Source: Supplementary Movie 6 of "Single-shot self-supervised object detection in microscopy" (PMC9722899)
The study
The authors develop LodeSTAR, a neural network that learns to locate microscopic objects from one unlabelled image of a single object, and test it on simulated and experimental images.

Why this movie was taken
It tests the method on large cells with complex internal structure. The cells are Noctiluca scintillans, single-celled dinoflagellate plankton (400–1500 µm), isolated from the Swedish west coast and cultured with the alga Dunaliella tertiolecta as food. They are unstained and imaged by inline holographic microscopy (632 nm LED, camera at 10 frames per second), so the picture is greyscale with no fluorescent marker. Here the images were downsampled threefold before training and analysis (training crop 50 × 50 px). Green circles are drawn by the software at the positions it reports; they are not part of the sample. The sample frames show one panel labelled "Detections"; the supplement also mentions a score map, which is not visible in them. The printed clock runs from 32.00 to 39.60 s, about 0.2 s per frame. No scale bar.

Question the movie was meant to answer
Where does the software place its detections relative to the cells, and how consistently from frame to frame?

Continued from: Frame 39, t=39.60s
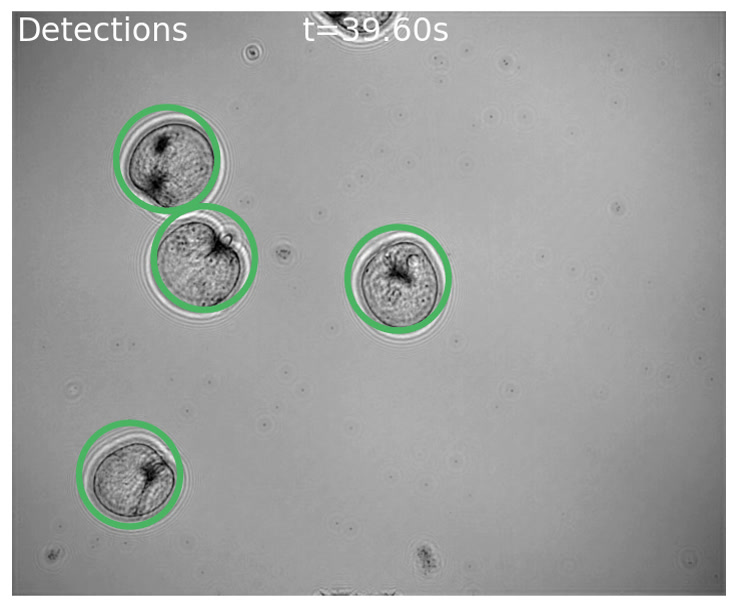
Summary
Each Noctiluca is a giant, mostly vacuolar cell whose dense cytoplasm gathers at one side and sends strands to the periphery. From other work, a large ammonia-filled vacuole gives buoyancy (PMC12388393), the flagellum is reduced, and a tentacle brings prey to the cytostome, so such cells mostly drift.

Four whole cells stayed rounded and intact. The isolated cell moved a tenth of its diameter by 32.80 s and had almost stopped by 33.20 s, when the farthest cell began to drift. From 33.60 to 37.60 s the cells were hidden and only score peaks could be followed. These advanced at unequal speeds, probably from uneven currents or differing depths. From start to end the farthest cell shifted roughly 0.85 diameter, the indented cell over half, and the other two about a fifth to a third. A fifth, edge-cut cell approached from about 32.2 s as a growing fringe and had come partly into view by 38.0 s. The farthest cell repeatedly extended and folded a thin filament at both ends of the movie, and the isolated cell moved a hook at the end, both inside steady outlines. Specks, probably Dunaliella, moved independently. No feeding or division was seen.

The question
The movie answers partly. In the frames with readable circles (32.00–33.40 s and 37.80–39.60 s), each whole cell carries one detection and algae carry none. Detections sit near the cell centre, usually within about a tenth of a diameter (a sixth in the two-mass cell at first), and often lean toward the same side of the image, so dense cytoplasm alone does not explain the lean. They follow drift to about 1–2% in most steps. The isolated cell's detection is the exception, slipping 6–7% of a diameter relative to the cell at 32.60, 33.00 and 38.20 s. Offsets also changed by several percent across the hidden stretch in the other three cells. Four score peaks persist from 33.60 s, but hidden circles prevent checking consistency then. In the companion movie of these same cells, the software instead marks the dense cytoplasm near the groove, so what it centres on differs between the two analyses. The edge-cut cell is undetected, and long-term or crowded performance is untested.

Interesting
The farthest cell's filament, about a third of a diameter long, unfolded and refolded within 0.8 s from 32.00 s, extended past the outline at 38.80 s and was folded again at 39.60 s. The isolated cell's hook was absent at first and changed shape through the last second. Moving appendages are likely; whether tentacle or flagellum is open, and frames 0.2 s apart are too sparse to give a beat rate. High-speed imaging refocused through the hologram, with and without prey, would test it.

The two-mass cell kept two dense masses, one radiating and reaching the surface; the companion movie's detection falls on this one, which fits the nuclear region near the groove. The other could be a food vacuole or, less likely, a second nucleus in early division. Confidence is low. A DNA stain, chlorophyll autofluorescence and hours of following the cell would separate these.

The farthest cell shifted about 0.85 diameter while the nearest clump, if it is the same one throughout, moved only about a tenth. The unequal travel is clear, its cause is not: depth-dependent flow is likeliest, weak self-propulsion possible. Tracking tracer beads at the same depth and comparing live with immobilised cells would tell.

